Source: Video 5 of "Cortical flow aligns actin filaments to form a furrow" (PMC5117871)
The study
The authors film the actomyosin cortex, the thin filament network under the plasma membrane, in one-cell C. elegans embryos. They measure cortical flow, actin filament orientation and cell shape, and compare them with a physical model. Unperturbed zygotes form two ingressions in turn: a pseudocleavage furrow during polarity establishment, then a cytokinetic furrow.

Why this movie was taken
It is one of the RNAi perturbation movies. The mother was fed nop-1 RNAi for 24 h; nop-1 depletion affects RhoA-dependent processes. The embryo expresses Lifeact::mKate2 (labels actin filaments) and endogenous NMY-2::GFP (non-muscle myosin II). Left: Lifeact, medial plane. Centre: NMY-2, cortical plane. Right: Lifeact, cortical plane. Spinning disk confocal; embryo slightly compressed on an agar pad. The paper's figures put anterior left; this is not stated for this movie. Printed clock (min:s) runs 00:00 to 19:36; distinct frames are about 4 s apart (worked out from the clock and frame count). Scale bar 10 µm.

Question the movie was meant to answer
How do cortical actin, myosin and cell shape behave over time in a zygote after nop-1 RNAi?

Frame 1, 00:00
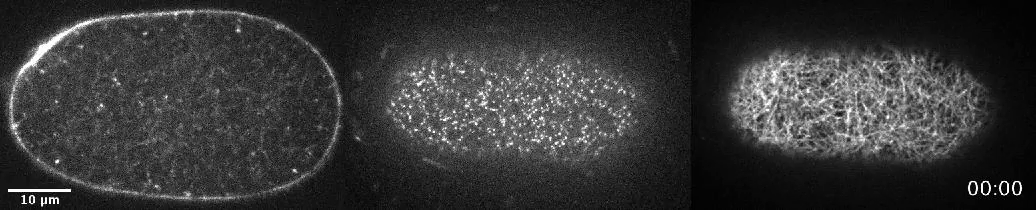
The system is the actomyosin cortex of a one-cell worm embryo, a thin layer of crosslinked actin filaments under the plasma membrane that NMY-2 motors pull on. RhoA sets its activity by promoting both filament assembly and myosin activation. In unperturbed zygotes, a cue from the sperm centrosome lowers contractility at the posterior, so cortex flows toward the anterior, helping carry anterior PAR proteins there. Flow compresses and aligns filaments into the pseudocleavage furrow, and later the spindle directs a second RhoA zone that drives cytokinesis. NOP-1 supports RhoA activation and is needed for pseudocleavage, whereas cytokinesis can also rely on CYK-4 in centralspindlin. Depleting NOP-1 therefore tests how flow, filament alignment and ingression depend on RhoA-driven contractility.

At this moment the cortex looks unpolarised and weakly organised. NMY-2 sits in many small puncta spread along the whole visible surface, with no cleared pole and none of the large foci typical of wild-type polarity establishment. Lifeact shows a dense mesh of filaments and short bundles running in many directions, with no circumferential band, and the medial outline is smooth. One shoulder near a pole has a thicker actin layer, whose cause is unclear. One frame cannot reveal flow, so the exact stage remains a guess, probably around the start of polarisation.

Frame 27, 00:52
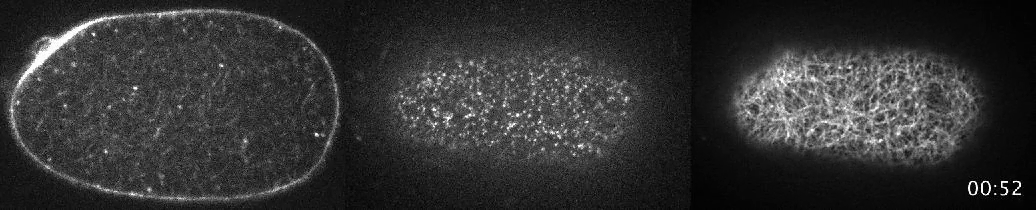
The zygote carries a small actin-outlined body against its thick-actin shoulder, probably a polar body from meiosis II. It comes into view by about 00:10-00:18 and is clearest at 00:52, lying outside an actin line that stays unbroken. It may therefore already have been extruded and be moving into the imaged plane, although late extrusion or a local bleb remains possible, since chromosomes are not labelled. Polar bodies usually form at the future anterior, which fits the paper's anterior-left convention. In other zygotes symmetry breaks shortly after meiosis ends (PMC7848089), so this cell is probably just short of polarising.

Across the visible surface, the actin mesh rearranges within roughly ten seconds, so few bundles can be followed from one view to the next. NMY-2 stays in scattered small puncta. Both labels creep together toward the presumed anterior, at only about 0.5-1 µm/min and at a similar speed along the whole length. A uniform creep gathers no cortex at either pole, and no pole clears, so polarising flow has not begun.

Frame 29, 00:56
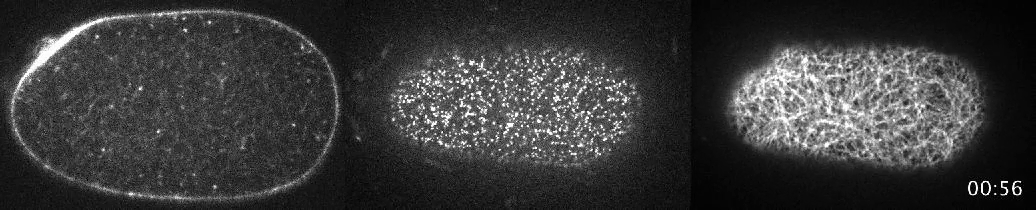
The cortex stays uniform, and its slow creep is too small to see in 4 s. NMY-2 puncta look brighter, sharper and more numerous along the whole visible surface, and the Lifeact mesh brightens with them. Both labels changing everywhere within about 4 s, with a slightly larger patch of cortex visible, fits a better-focused cortical plane more than a surge of myosin recruitment. In wild-type zygotes, contractile pulses instead gather NMY-2 and actin into local foci over tens of seconds, and no such foci form here.

The sharper view shows myosin as small, separate clusters, probably minifilaments, at both poles and the middle alike. Several actin arcs and junctions toward the presumed anterior hold their positions, so the network keeps part of its architecture over 4 s even though it remodels over about ten.

The presumed polar body looks fainter and less rounded, while the thick actin beside it persists. It may be leaving the medial plane, so its identity remains unconfirmed.

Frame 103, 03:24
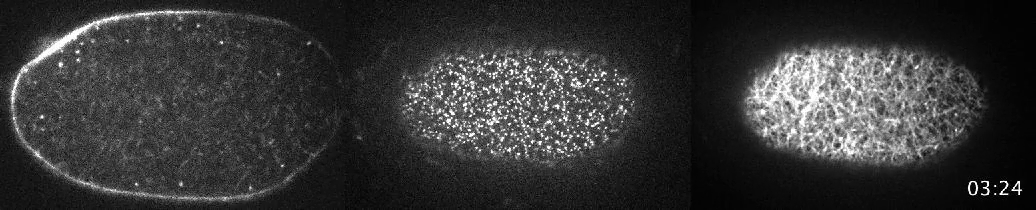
The zygote breaks symmetry and starts a cortical flow toward the presumed anterior. From about 01:20-01:30 NMY-2 puncta and the actin mesh move together, and by 03:00 they travel at 4-5 µm/min near the posterior but only about 1 µm/min near the anterior. That gradient stretches posterior cortex and compresses it ahead. Flow in the paper's unperturbed movie reaches about 9-12 µm/min, and nop-1 mutants elsewhere also have attenuated flow (PMC9799973), so contractility is probably weakened but not lost.

Medial actin at the posterior pole thins from about 01:40 and is barely visible by 03:24, while the anterior stays strong, which argues against general bleaching. In other zygotes, the sperm centrosome, via Aurora A, locally removes the RhoA activator ECT-2, and flow amplifies that asymmetry. The cue probably still acts here.

On the imaged surface Lifeact becomes denser anteriorly. NMY-2 falls more mildly toward the posterior, without large foci, and no transverse band or ingression forms. The rounded body beside the shoulder is clear again at 01:46-02:10, favouring a polar body.

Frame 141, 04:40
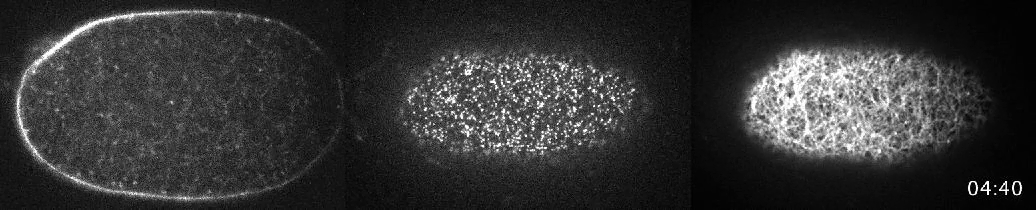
The zygote is in full polarising flow, but too weakly to build the large foci and furrow of wild type. NMY-2 puncta and actin move anteriorly together at about 4.5-6 µm/min near the posterior, falling to below 1 µm/min near the anterior, so cortex is stretched behind and compressed ahead. Roughly half the speed seen in the paper's unperturbed movie, this flow gives filaments only a slight transverse bias, well under half the unperturbed value.

Flow and local loss thin the posterior network. By 04:28-04:40 Lifeact there is a little over a third of its anterior level, and the medial posterior outline stays faint while the anterior cap and shoulder remain strong. The tapering posterior tip may lie partly out of focus, but agreement between planes supports real loss.

NMY-2 falls only to about three quarters of its anterior level and keeps small puncta throughout. Probably too little RhoA is active to gather myosin into large foci. The anterior pole also draws inward by about 1 µm, perhaps as the cell moves within the eggshell, and no furrow forms.

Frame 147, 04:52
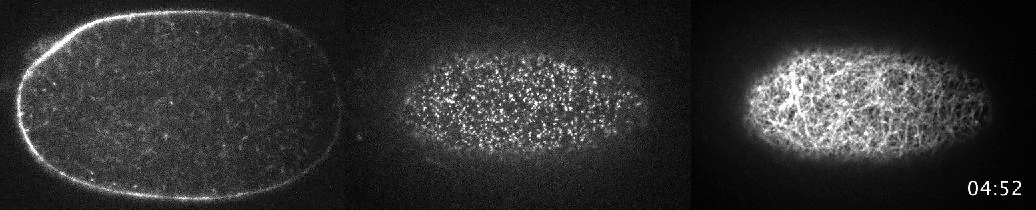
The presumed anterior cortex holds together one roughly transverse actin bundle, or a row of linked short bundles, for the full 12 s while the surrounding mesh rearranges. Crosslinking and local myosin tension could allow it to outlast its individual filaments. It lies where the anterior-directed flow has slowed to about 1 µm/min, so it moves only a fraction of a micrometre; nearer the posterior both labels still travel at about 4-5 µm/min. The slowing along the cell compresses the network and could help turn filaments transverse. The bundle spans only part of the visible surface, and the medial outline does not indent beside it, so it is not a furrow.

NMY-2 forms no matching line or large focus. Its puncta sharpen and reach the posterior tip at 04:44-04:48, then dim everywhere as the Lifeact mesh changes texture, which points to a focal shift rather than myosin recruitment and loss. Posterior myosin therefore has not cleared, and the sparse actin at the surface tip was probably partly a focus effect. The medial actin outline remains weaker posteriorly, so modest actin asymmetry still stands.

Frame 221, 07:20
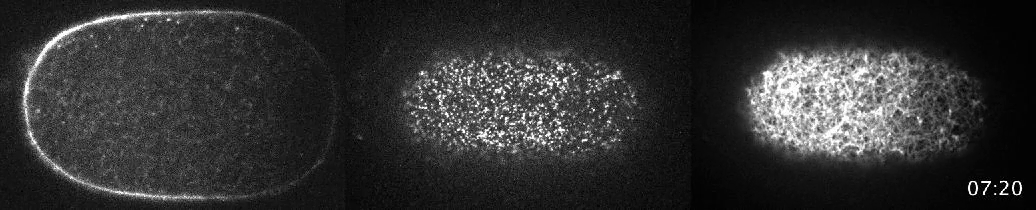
The zygote keeps flowing toward the anterior, at about 4-5 µm/min near the posterior, and its actin polarity deepens. Lifeact stays dense over the anterior and middle surface and becomes a thinner, more open mesh posteriorly, falling from about a third to a quarter of its anterior level by 06:30. The medial outline agrees, with a strong anterior cap and a faint posterior. NMY-2 becomes asymmetric more gently, to roughly 0.6 of its anterior level by 07:20, and keeps distinct puncta out to the posterior tip. Since both labels flow at the same speed, flow alone cannot explain the difference; probably the cue also reduces posterior filament assembly.

The transverse bundle was short-lived: a curved arc occupies that region at 05:16, and a randomly oriented mesh replaces it by 05:42. Filaments keep only a slight transverse bias, NMY-2 forms no large foci, and no furrow appears.

From about 06:30 a Lifeact-poor clearing appears inside the posterior pole, probably around the sperm pronucleus, which is unlabelled. The anterior shoulder rounds up as the pole draws inward.

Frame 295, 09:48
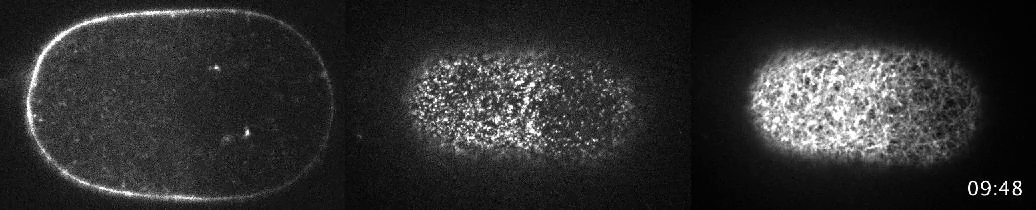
The zygote's polarising flow winds down while its pronuclei probably meet. Anterior-directed movement near the posterior falls from about 4 µm/min at 07:20 to below 1 µm/min by about 08:40. Meanwhile a round Lifeact-poor clearing appears mid-cell at 07:28-07:40, moves posteriorly, and joins the posterior clearing by 08:12-08:24. It is probably the female pronucleus reaching the sperm pronucleus; the joined clearing then begins moving back toward the centre.

Myosin polarity sharpens as flow stops. NMY-2 posteriorly drops to slightly under half its anterior level by 09:48, and a dim posterior meets a puncta-rich anterior and middle across a fairly sharp boundary. Flow has carried puncta there, but continued loss after it slows suggests local dissociation too. Some puncta persist at the posterior tip.

Brighter puncta form a short, partly transverse row at the boundary. Lifeact shows no matching aligned band, and the medial outline stays smooth, so no pseudocleavage furrow has formed. Thin posterior medial actin partly recovers. From 09:16-09:24 bright actin spots appear on both sides of the joined clearing, perhaps near the centrosomes, which are unlabelled.

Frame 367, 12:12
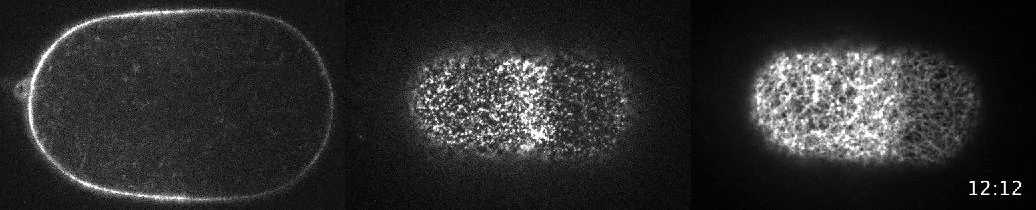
The zygote now maintains two cortical domains across a boundary just posterior of mid-length, with almost no cortical flow. The short myosin row seen at 09:48 widens by 11:00-11:24 into a band of dense NMY-2 puncta across most of the visible surface, rising to about 1.6 times the anterior level by 12:12. Lifeact steps down near the same line, from a dense, clumpy anterior network to an open posterior mesh.

Both labels move at well under 1 µm/min and the boundary stays within about 2 µm, so the band grows mainly by local recruitment or retention, perhaps set by PAR proteins, rather than sweeping. The paper's unperturbed movie shows a similar stationary boundary after its pseudocleavage furrow relaxes, so this organisation is not peculiar to nop-1 RNAi. Actin shows no clear transverse alignment and the medial outline stays smooth: enrichment alone has not produced ingression.

The cytoplasmic actin spots flank the pronuclear clearing and shift anteriorly with it as it centres, until about 11:16, which fits structures carried with it, perhaps near centrosomes. They fade by 12:12. An actin-outlined body at the anterior pole from about 11:00 resembles a polar body.

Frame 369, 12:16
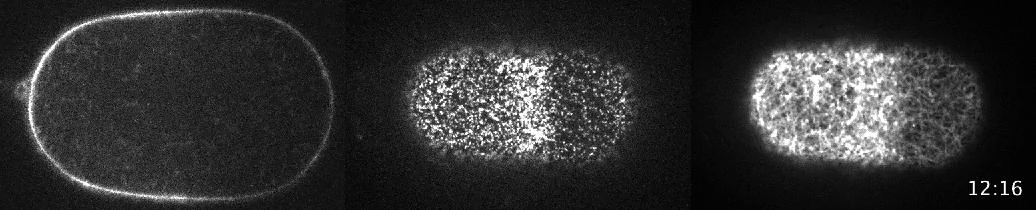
The zygote holds its two cortical domains essentially unchanged over these 4 s. The dense NMY-2 band and the step in Lifeact density stay on the same line just behind mid-length, and the medial outline remains smooth. The NMY-2 puncta look sharper out to the posterior tip and slightly more cortex comes into view at both ends, so this probably reflects a focus or contact change more than new myosin recruitment.

The anterior actin network keeps its architecture on this timescale. A short transverse bar and an oblique bundle between it and the boundary both persist with barely any displacement, while the oblique one becomes thicker or more distinct. Crosslinkers could hold such bundles together as filaments turn over. Their near-fixed positions argue against fast flow through this region, though slow flow would be hard to detect in 4 s. Their differing orientations show that compression has not aligned the network into a furrow-like band.

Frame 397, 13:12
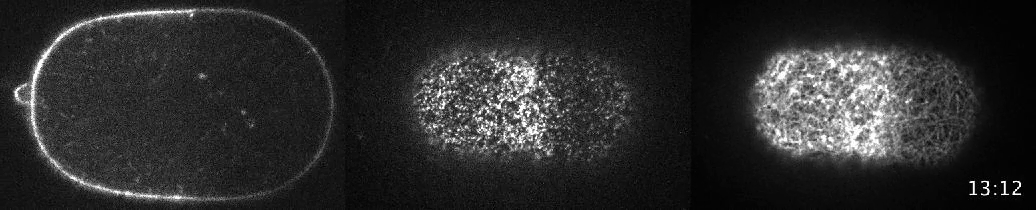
The zygote's boundary creeps anteriorly as a slow flow returns. Both labels move at about 1-1.5 µm/min around the boundary, against near zero toward the anterior pole, and the line shifts by about 1-2 µm over the minute. Flow therefore carries the boundary a little, in addition to any domain-specific regulation. The dense NMY-2 band merges into the anterior domain but ends sharply posteriorly.

NMY-2 dims over the whole surface after 12:30, most behind the boundary, where puncta are sparse by 13:12. The posterior Lifeact mesh stays visible, so myosin may be unbinding while filaments remain, but the gradual loss everywhere also fits a slow focal drift.

The anterior network remodels quickly: the transverse bar persists to 12:26 but is lost by 12:34, replaced by other short bundles without shared alignment.

A small actin-rich point projects inward from one side of the medial outline by 12:54 and persists, level with the boundary. It could be a tiny membrane fold or a first hint of ingression, but the cell does not narrow. Cytoplasmic actin spots return and change position. The presumed polar body now stands out clearly at the anterior pole.

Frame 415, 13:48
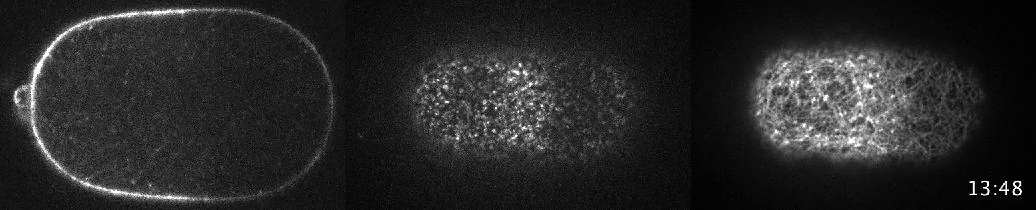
The zygote's anterior cortex is loosening, so the contrast between its two domains softens. Lifeact gaps open first toward the anterior by about 13:24, enlarge through 13:36, and reach the region near the boundary by 13:48, leaving bright nodes and curved bundles around sparser patches. The dense NMY-2 band persists to about 13:36, then fades into fewer, more separate puncta, though myosin remains richer anteriorly. Both labels lose signal together across the surface, so a slow focal drift probably adds to any real loss.

Opening gaps are harder to explain by focus and suggest that filament loss outpaces assembly there, perhaps because RhoA activity falls as the cell cycle advances. This is not the relaxation that ends wild-type pseudocleavage: polarising flow stopped about five minutes ago, as the pronuclei met. The bundles share no transverse alignment, and slow anterior flow of about 1 µm/min continues around the boundary.

The inward actin point disappears and the medial outline stays smooth, so it was not a lasting start of ingression. Cytoplasmic actin spots fade again, consistent with transient structures.

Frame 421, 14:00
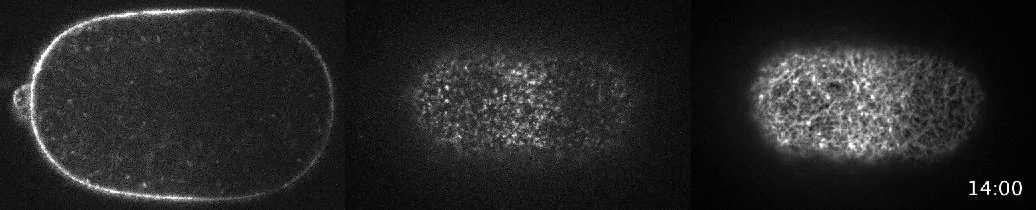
The zygote's anterior cortex keeps remodelling around a few stable anchor points rather than simply dissolving. One bright actin node and the sparse patch beside it hold almost the same positions for the full 12 s, while finer filaments around them change. From about 13:54 an oblique bundle takes shape between this node and another one further toward the side, and it is distinct by 13:56-14:00. Filaments are therefore still being assembled or gathered as the network opens, probably by local crosslinking and residual myosin tension, so the loosening described at 13:48 is uneven turnover rather than wholesale loss.

NMY-2 dims by similar fractions in the anterior, the boundary band and the posterior, and Lifeact dims slightly too, which fits focal drift at least as well as waning contractility. Myosin stays richer anteriorly. No NMY-2 line marks the new bundle, but the blurred puncta make that weak evidence against a local contraction.

The fixed anterior nodes show no fast flow, and near the boundary both labels creep anteriorly at about 1 µm/min or less. Bundles still lack a shared orientation and the medial outline stays smooth, so no furrow is forming.

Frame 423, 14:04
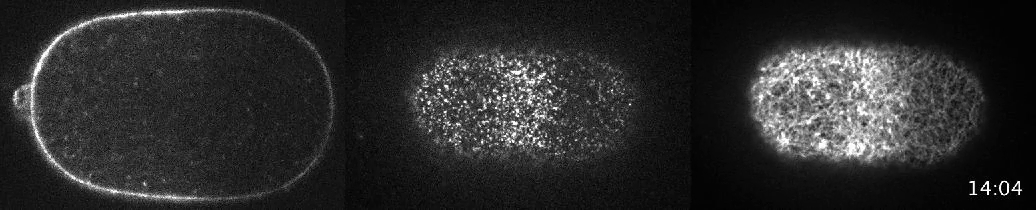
The zygote still holds a dense myosin band just anterior to the domain boundary, although its cortex carries less myosin than two minutes ago. NMY-2 puncta brighten and sharpen in one step by 14:02, from the anterior cortex to the posterior tip, then change little by 14:04, and Lifeact brightens everywhere in the same step. Restored focus explains this more simply than recruitment across both domains within 2 s. Some of the dimming at 13:12-14:00 was therefore optical. Lifeact contrast changed little through it, so a sharp actin mesh is a poor control for myosin focus.

Compared with the equally sharp view at 12:16, NMY-2 is about a third lower in the anterior, the band and the posterior alike, while Lifeact has fallen much less. Myosin probably declines across the whole cortex, with its polarity unchanged, as RhoA activity wanes.

The oblique anterior actin bundle and the node at its end persist almost in place, supporting a locally stable, crosslinked scaffold without fast flow. No shared transverse alignment or medial indentation appears.

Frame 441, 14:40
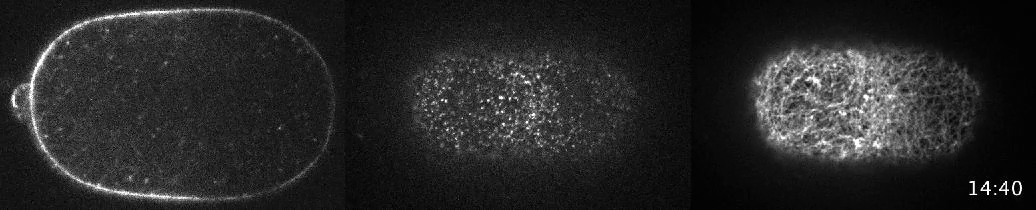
The zygote's cortex starts flowing toward the anterior again while its myosin keeps declining. From about 14:20 both labels move anteriorly at roughly 1.5-2.5 µm/min behind mid-length and 0.5-1 µm/min toward the anterior. This stage precedes furrowing, so the posterior cortex may be relaxing as anaphase approaches, though the spindle is not labelled.

NMY-2 dims from about 14:16, and by 14:40 the dense band has become fewer, separate puncta. Lifeact dims as well, so focus contributes. The anterior actin network opens at the same time: sparse patches enlarge from 14:22, edged by curved bundles, while the posterior mesh changes little. Probably RhoA activity is falling, so myosin unbinds and filament loss outpaces assembly.

The oblique bundle present at 14:04 is lost by about 14:22, but a bright actin cluster and a curved bundle beside a gap hold nearly the same positions to 14:40, where flow is slowest. Crosslinking probably preserves these supports as the mesh thins.

A short transverse actin line near the domain boundary, clearest at 14:16, is gone by 14:28. The medial outline does not indent, so this brief alignment builds no furrow.

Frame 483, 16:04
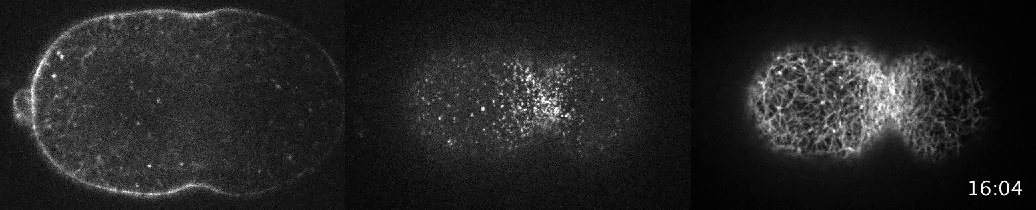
The zygote has begun cytokinesis, so depleting NOP-1 has left a working route to furrowing. Cortical flow converges first: from about 14:55 posterior cortex moves anteriorly at 3-4 µm/min while anterior cortex is almost still, and transverse bias appears in the equatorial actin. Lifeact and NMY-2 then build together, Lifeact from about 15:10 and NMY-2 by 15:26, at a site about 3 µm posterior to the old myosin band. Filaments turn more strongly transverse from 15:42, and the medial outline dips on one side by 15:50 and on both by 16:04.

Probably anaphase has begun, and centralspindlin with CYK-4 activates RhoA at the equator. Cytokinesis without NOP-1 is known to depend on this route (PMC4552957). Flow would compress and align filaments, though other work shows rings can assemble with little flow (PMC7546906), so local recruitment probably contributes.

The posterior pole bulges outward by about 2 µm and its medial actin fades, as if relaxing. The anterior actin opens into a sparse net. Myosin outside the equator falls, following an earlier decline everywhere; activity thus seems to drop generally and then recover only at the equator.

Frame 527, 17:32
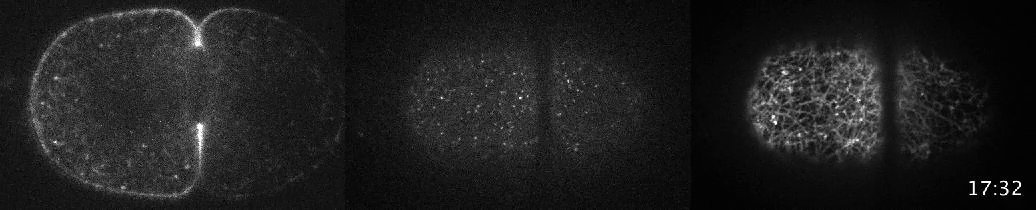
The zygote is now cleaving in two, with a contractile ring pulling the equatorial membrane inward. The band first tightens: by 16:18 NMY-2 is densest at the equator and Lifeact filaments there run mostly transversely. Cortex then streams into the furrow from both sides, at about 4-5 µm/min from the anterior and 9-11 µm/min from the posterior around 17:00, so flow compresses and aligns the band while supplying it with material. The neck narrows at 16:34, and by 16:48 the equatorial cortex has dropped below the imaged surface, splitting it into two domains.

In the medial plane, one side folds inward first, becoming a straight, actin-rich double sheet by 16:48, while the other deepens mainly after 17:02. Ingression is therefore asymmetric, as is common in wild-type zygotes. Both tips carry bright actin by 17:32, probably the ring in cross-section, with about 12 µm, a little under half the cell's width, still open.

NMY-2 beside the furrow fades after 16:48, and the actin there loses its density and alignment, as expected if this cortex is drawn inward; a focal shift at 17:30 exaggerates the fading. The future anterior daughter keeps the denser actin mesh, so the earlier asymmetry persists into division.

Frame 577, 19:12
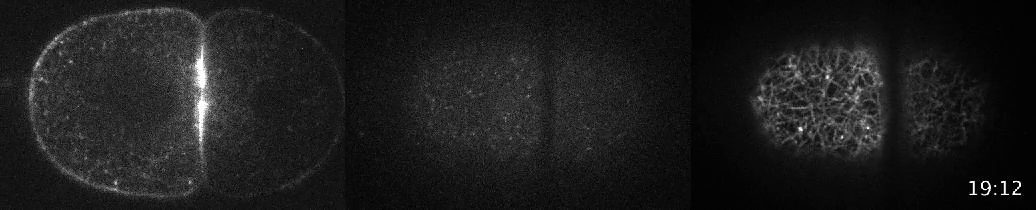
The zygote has almost finished cytokinesis: the ring has drawn both membrane folds inward until only a small actin-poor gap, or a thin bridge, separates them at 19:12. Both tips advance at similar, fairly steady speeds to about 18:22, then closure slows. Ingression was therefore asymmetric mainly at the start. The slowing probably reflects the ring meeting the compacted spindle midzone, which is unlabelled, so neither a midbody nor final sealing can be confirmed.

The tips thicken and brighten as the opening shrinks, while actin in the older, outer part of the folds thins. A shortening ring that keeps or adds filaments faster than it loses them would do this. NOP-1 depletion evidently leaves enough contractility to close it.

Away from the furrow, NMY-2 puncta fade in both daughters until few remain by 18:56, with slight recovery at 19:12. Probably cortical RhoA activity is falling as mitosis ends, although bleaching and focus may contribute. Lifeact mesh persists, denser in the anterior daughter, so the filament network outlasts most visible myosin.

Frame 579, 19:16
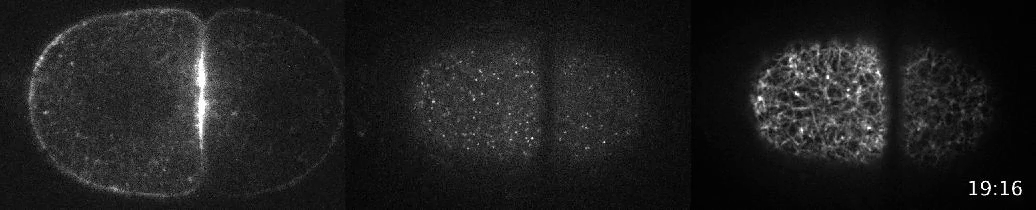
The two forming daughters remain joined or only just separated, as the last gap between the ring's folds is now almost closed. The medial Lifeact signal runs nearly unbroken across the cell at 19:14-19:16, with only a faint narrowing where the tips met at 19:12. The gap had been filling gradually, but this last jump coincides with a change of focus, so it need not mark the moment of closure. Probably the ring has shrunk below what this plane resolves. Actin continuity does not show that the membrane has sealed, and abscission in these embryos usually comes later.

NMY-2 puncta reappear sharply in both daughters by 19:14, then barely change. Appearing everywhere within 2 s, with more posterior cortex visible, they fit restored focus or contact better than recruitment. The fading at 18:56-19:12 was therefore at least partly optical, and small myosin clusters persist at this stage, still denser in the anterior daughter.

Anterior actin brightens too, but a longitudinal bundle and several nodes barely move, so the cortex shows no fast flow or surge of contraction after furrowing.

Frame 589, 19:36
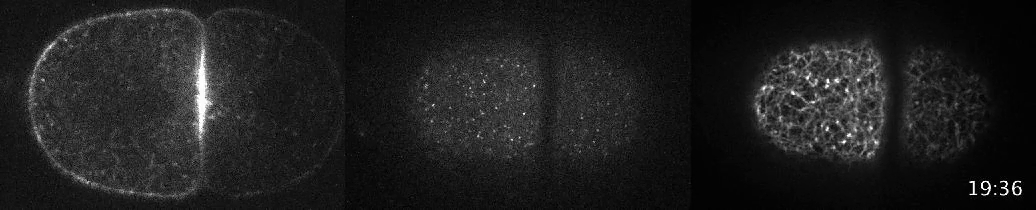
The zygote now looks like two cells with a continuous actin-rich partition, and the anterior daughter's cortex coarsens behind it. Medial Lifeact stays unbroken across the former gap, brightest at the centre where the ring closed last. A small actin protrusion on its posterior side by 19:36 could be ring remnant or a membrane fold, and membrane sealing remains untested.

In the anterior daughter, actin gaps widen from about 19:26. The longitudinal bundle seen at 19:16 fades, an oblique one lengthens from a nearly fixed node, and a curved bundle edging a gap forms by 19:30, then breaks into bright spots by 19:36. Probably filaments are lost between crosslinked nodes while weak residual myosin gathers others. NMY-2 puncta stay small, without a large focus. Actin in the posterior daughter still drifts toward the partition at about 2-4 µm/min, faster than in the anterior daughter (about 1 µm/min or less), so the cortex there has not come to rest.

Over the whole movie, this nop-1 RNAi zygote polarised its cortex with a weak flow and without a pseudocleavage furrow, then aligned actin and ingressed at cytokinesis, consistent with NOP-1 being dispensable for the second RhoA zone.

